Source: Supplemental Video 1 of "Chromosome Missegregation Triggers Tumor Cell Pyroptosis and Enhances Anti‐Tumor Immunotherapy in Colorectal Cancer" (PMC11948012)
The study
The authors work with human colorectal cancer cells, mainly the HCT116 line, and change the level of the transcription factor YY2 to test whether it affects mitosis and chromosome segregation. They also study tumor cell fate and the immune response in mice.

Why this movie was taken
It is the control of a pair. These HCT116 cells carry the empty vector (pcCon, pcEF9-Puro); the companion movie shows cells overexpressing YY2. The file order and caption point to the control, but no label in the frames names the condition. DNA was stained live with Hoechst 33342 for 30 min before imaging; the single channel shown in green is presumably this stain. Single panel, inverted fluorescence microscope, 37 °C, 5% CO2, one image every 5 min. The printed clock runs from 00:00 to 00:45, read as hours:minutes from the 5 min interval and 10 frames. No scale bar is seen or scale stated.

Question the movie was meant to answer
How does the stained DNA of a control cell change in shape and position during mitosis, and how long do the changes take?

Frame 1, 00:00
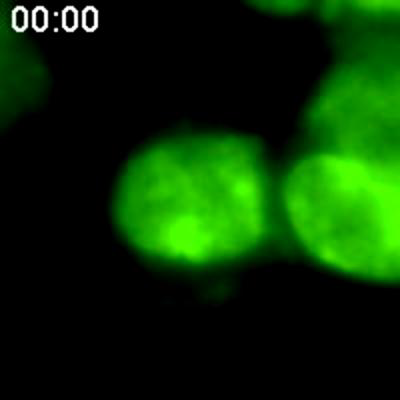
These are HCT116 colorectal cancer cells, near-diploid and, going by file order and caption, carrying only the empty vector, so they should show division at the line's normal YY2 level. Hoechst, presumably the one signal here, sits in the minor groove of DNA and brightens where chromatin is dense, so it reports the chromosomes but not the spindle, envelope or cell membrane. In a normal mitosis, condensin compacts the duplicated chromosomes, the nuclear envelope breaks down, and microtubules capture kinetochores and align the chromosomes. The spindle checkpoint holds back the anaphase-promoting complex until all are attached; separase then cuts cohesin and the sisters part. The movie tests how long this takes in control cells, as the baseline for YY2 overexpression.

The isolated cell near the centre still keeps its DNA in one rounded, smooth-edged nucleus, with no plate or separated masses. Its chromatin is uneven, with one large dense patch near the margin and a smaller one along the side facing its neighbour. That fits late G2 or early prophase, but interphase heterochromatin could look the same, and no individual chromosomes are resolved. The neighbouring nuclei are also rounded and look interphase-like, partly overlapping, as expected in HCT116 clusters.

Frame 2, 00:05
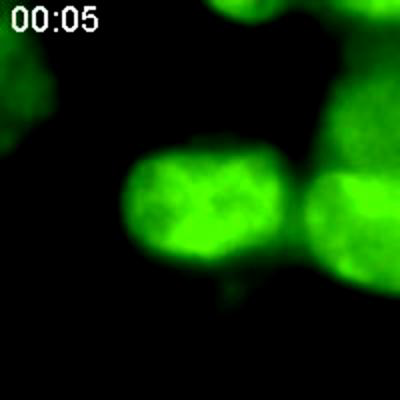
The central cell now seems to be compacting its chromosomes, which strengthens the late G2 or prophase reading over plain interphase. In five minutes its Hoechst signal has become brighter and coarser. The dense patch at the margin has spread into broad, connected bands that reach across the nucleus, leaving dimmer pockets between them. The neighbouring nucleus keeps its finer texture and much the same brightness, so a general change in staining or exposure is unlikely, though a focus shift could add to the contrast.

Cyclin B–Cdk1 activity and condensin II, which works inside the nucleus during prophase, probably drive this compaction. The dimmer pockets could be nucleoli or simply chromatin-poor space.

The DNA mass has also flattened, becoming shorter on one axis and slightly longer on the other. That could reflect chromatin reorganising or the nucleus tilting. Its outline is still mostly smooth, so envelope breakdown cannot be called, and there is no metaphase plate yet. The surrounding nuclei shifted together, which is mostly stage drift. The central nucleus followed them only in part, because one of its edges stayed in place as it flattened.

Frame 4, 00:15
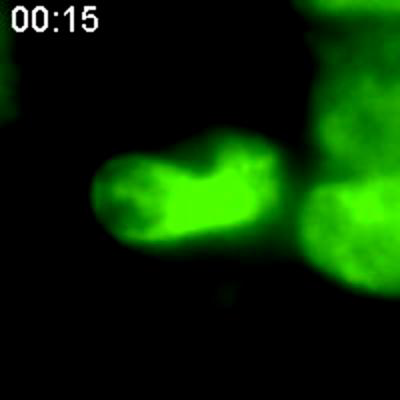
The central cell has probably passed from prophase into prometaphase, gathering most of its chromosomes into one compact mass. Most of this happened in the first five minutes: by 00:10 the separate bands and pockets had already merged into a dense Hoechst block whose brightest area had about doubled, leaving dimmer DNA mainly at the end away from the near neighbour. By 00:15 the block is about a quarter smaller in area, and the dimmer end shows strand-like DNA. The near neighbour keeps its texture and brightness, so the gain belongs to this cell, although saturation hides any structure inside the block.

The smooth oval outline is gone: a shallow dip seen in one side at 00:10 has become a deep notch, and the DNA is slightly longer overall. Envelope breakdown would allow that, letting microtubules capture kinetochores while motors such as dynein and CENP-E move chromosomes toward the equator. The dim end could then hold chromosomes not yet aligned.

That remains an inference, because neither envelope nor spindle is labelled. That end still has a smooth, rounded margin, and a folded nucleus or an overlapping, out-of-focus one could look similar. No clean metaphase plate and no sister separation is visible.

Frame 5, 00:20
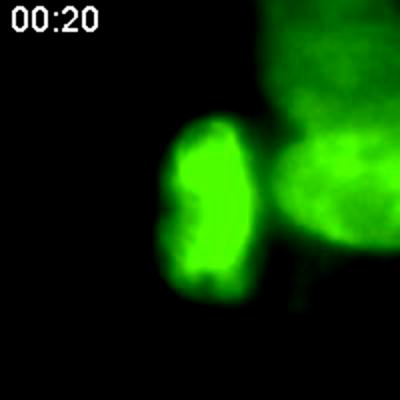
The central cell now looks to be in late prometaphase, with most of its chromosomes drawn into a broad, plate-like bar. The dense Hoechst mass is larger, and the strand-like DNA and rounded end seen five minutes ago are gone. That favours chromosome congression and weakens the overlapping-nucleus reading, though a focus change could contribute.

The bar's long axis lies roughly a quarter turn from the previous one, while the interphase neighbour has mainly shifted with the field. Dynein pulling on astral microtubules could have rotated the spindle, or kinetochore motors could have regathered the chromosomes along a new axis; five-minute sampling cannot separate these.

The mass is still thick, notched on the side away from the neighbour and fringed with dimmer signal. Some chromosomes may be unaligned, or this may be a curved or tilted plate. No sister separation is visible, so the spindle checkpoint is probably still restraining anaphase, about 15 minutes after compaction became evident.

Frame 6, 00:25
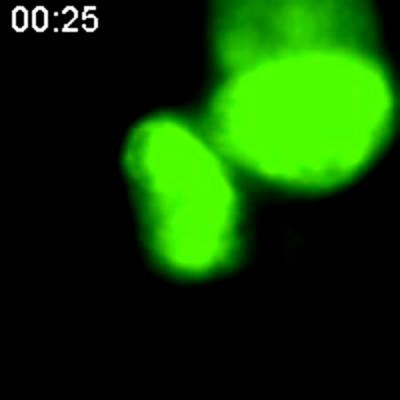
The central cell appears to be at or near metaphase, holding its chromosomes in one bar while sister separation has still not begun. The bar keeps its length and thickness to within about a tenth, so no further compaction can be claimed. The notch on the side away from the neighbour is no longer evident, which would fit the last chromosomes reaching the equator, but saturation could equally hide a remaining gap. A dim loop lies at one end, so a chromosome or two may still be unaligned, or part of the plate may be out of focus.

The bar has turned by about 20°, and the neighbour has swung around it in the same direction by a similar angle. The cells may therefore have turned together, but spindle rotation remains possible.

The neighbour is now almost uniformly saturated yet keeps its large, smooth oval outline. The nucleus behind it has brightened by about half as well, so a focus or display-gain change across the field is likelier than early condensation in the neighbour. It no longer serves as a brightness reference. Unsatisfied checkpoint signalling, or the short delay before cohesin cleavage, could be holding the sisters together, about 20 minutes after compaction became evident.

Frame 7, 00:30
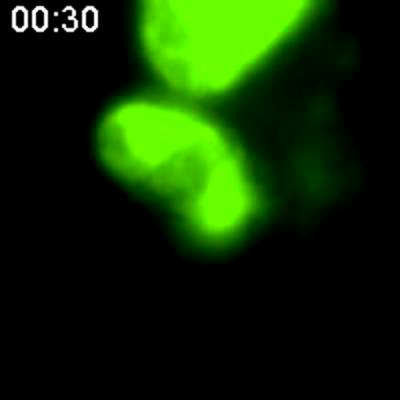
The central cell has opened its compact bar into two dense DNA regions joined by dimmer chromatin, the first sign that its chromosomes may be parting, though not yet clear anaphase. The regions are unequal, a broad wedge with about twice the dense area of the smaller block, and they lie along the old bar's length. If that bar was an edge-on plate, sister chromatids should instead part across it as separase cuts cohesin. The spindle may have tilted between frames, so that early anaphase is seen obliquely; in another control cell of this study (Supplemental Video 7), an edge-on plate looked face-on five minutes later. A curved or ring-like plate that has not yet split also remains possible.

The neighbour swung around the central cell by roughly the same angle as the bar turned, about 30 to 40°, so the pair probably rotated together and no separate spindle rotation is needed. The neighbour's nucleus is partly out of view, which makes its angle rough.

The dim pocket lies on the side away from the neighbour, where the notch was at 00:20, so that gap probably persisted beneath the saturation at 00:25, which weakens the metaphase call. Two matched masses moving apart would settle it, now about 25 minutes after compaction became evident.

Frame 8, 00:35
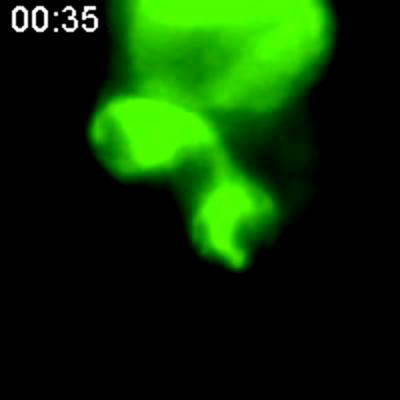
The central cell is now probably in anaphase, having drawn its chromosomes into two dense masses. Their centres lie roughly a quarter farther apart than five minutes ago, and the broad dim chromatin between them has thinned to a narrow strand on the side facing the neighbour. Continued separation along nearly the same axis favours anaphase over an unsplit plate seen obliquely, with onset between 00:25 and 00:30. Separase would have cut cohesin, letting shortening kinetochore fibres and midzone sliding pull the sisters apart.

Each mass has a dim pocket on its outer side, as if chromosomes were curving around a pole. Yet the masses still look unequal, perhaps through tilt or uneven segregation, and the axis along the earlier bar remains unexplained. The strand could be trailing arms, a chromatin bridge or blur.

The neighbour's signal now has a saturated part and a dimmer part with a step between them, perhaps two overlapping nuclei, so the dimmer one cannot be identified securely as the nucleus that was saturated before. Neither part shows condensed chromosomes.

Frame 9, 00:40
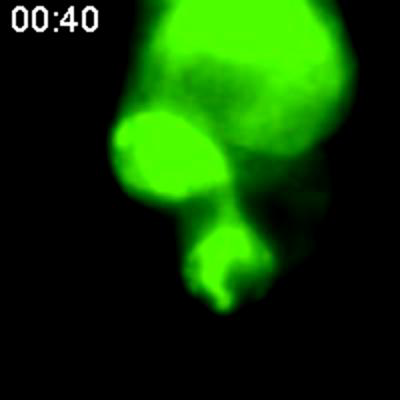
The central cell has probably reached late anaphase or early telophase, keeping its two chromosome sets apart while their separation slows. The centres moved only about a twentieth farther apart, within measuring error, against roughly a quarter in the previous interval. In human RPE-1 cells, the first five minutes of anaphase are the period of major chromosome segregation (PMC8098747), and this cell is 10 to 15 minutes past onset by my estimate. The line joining the sets has turned by about 13°, so the dividing cell or its spindle is still reorienting, unless the larger set's changed outline merely shifted its centre.

The larger set has become a smoother oval, its dim outer pocket mostly filled, and its dense area has grown by nearly half while the smaller set's has not changed. Chromosomes clustering before envelope reassembly would smooth it, but should not enlarge one set alone. A turn of that set into view, or light added by the neighbour pressed against it, is likelier. The smaller set keeps its open, cup-like shape, so the sets look still more unequal, though unequal segregation is not established.

The narrow strand also persists, making briefly lagging arms less likely and a chromatin bridge more plausible; blur remains possible. No separated, rounded daughter nuclei are visible, and with only DNA labelled, neither envelope reassembly nor cytokinesis can be judged.

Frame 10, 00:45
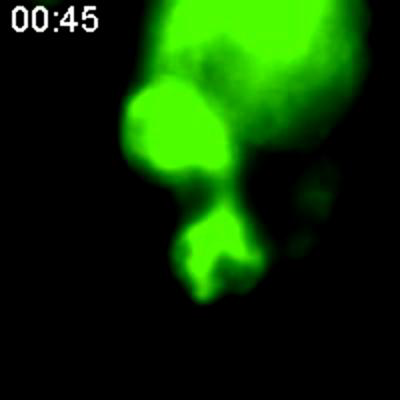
The central cell has nearly stopped moving its chromosome sets apart and looks to be in late anaphase or early telophase. Their centres again separate by only about a twentieth, within measuring error, with anaphase onset 15 to 20 minutes back by my estimate. The line joining them has turned by another 10° or so, in the same direction as in the previous interval, so the cell or spindle probably keeps reorienting. Both sets stay dense, so chromatin decondensation is not evident, though saturation could hide its start.

The narrow strand facing the neighbour is slightly longer and has dimmed at its middle, but still joins the sets, and the smaller set tapers toward it. It now stands clear of the neighbour's light against a dark gap, which makes blur from that nucleus an unlikely explanation. A stretched chromatin bridge or late-resolving arms would fit; topoisomerase II normally untangles such links. The larger set now has a slightly indented inner face. The smaller stays cup-shaped, and the inequality remains unexplained.

The movie ends about 40 minutes after compaction became evident: plate-like by 15, separating by 20 to 25. Completed division is not shown, and one cell cannot establish the control's usual timing or fidelity.

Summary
Mitosis divides duplicated chromosomes by compacting them, attaching them to the spindle, and cutting sister cohesion once the checkpoint is satisfied. Hoechst, presumably the signal here, reports only the chromosomes. At 00:00 the central HCT116 cell had one rounded nucleus. By 00:05 its chromatin had coarsened into connected bands, probably prophase compaction. By 00:10 these had merged into a dense block, which was deeply notched by 00:15, consistent with prometaphase after envelope breakdown. From 00:20 to 00:25 the cell held most of its DNA in a thick bar, possibly a plate, though never a clean one. At 00:30 the bar opened into two regions, and by 00:35 these had moved clearly apart, probably anaphase. Separation then nearly stopped through 00:45, with a narrow strand still joining two unequal, dense masses. The staging is inferred, since spindle, envelope and cortex were unlabelled. Dying cells can also condense and fragment DNA; the ordered sequence favours mitosis but does not exclude abnormal division.

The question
Partly answered. This cell took its DNA from a rounded nucleus (00:00) through visible compaction (00:05) and a dense central mass (00:10–00:15) to a bar (00:20–00:25), then two masses (00:30–00:45). Compaction to bar took about 15 minutes, and compaction to separation about 20 to 25, each uncertain by at least one five-minute interval. The frames at 00:10, 00:20 and 00:35 show the main changes best. This is quick for a control: in three other control clips of the study (Supplemental Videos 7, 9 and 11), about 40 to 50 minutes pass from the last rounded nucleus to two masses. An earlier YY2 study reports 53.6 minutes from envelope breakdown to anaphase in control HCT116 cells (PMC11234461). Metaphase length is unclear because saturation and tilt hide the plate, and mitotic exit is not shown. One cell, whose control identity rests on file order and caption, cannot give typical timing or show any effect of YY2.

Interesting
1. The two DNA masses stay joined by a strand from 00:35 to 00:45, which lengthens and dims at its middle. This could be a chromatin bridge from unresolved sister DNA or fused chromosomes, even in a control cell. The imaging itself might contribute: a Hoechst-derived dye, SiR-DNA, causes anaphase bridges under light (PMC10509460). Confidence is moderate to high that the link is real, low on its cause. Confocal stacks with PICH staining for ultrafine bridges, and cells with labelled H2B instead of dye, would test it.

2. The masses look unequal and part along the earlier bar's length, whereas sisters should part across an edge-on plate. The bar may have been a tilted plate, an already stretched early anaphase, or a disordered spindle. Tilt is credible: in Supplemental Videos 7 and 9 the bar turns face-on before it parts, and in Videos 9 and 11 the two masses also look unequal, perhaps through focus. Confidence in unequal segregation is low. Three-dimensional imaging of H2B and tubulin, with centromere counts, would distinguish these.

3. The dividing cell and its neighbour seem to turn together between 00:20 and 00:30. The line joining the masses then turns back by about 20° from 00:35 to 00:45. Cell contacts could couple the early turn, or a loosely attached cluster may simply have moved. Confidence is moderate for joint turning, low for mechanism. Membrane and E-cadherin imaging on firmly adherent cells would test it.

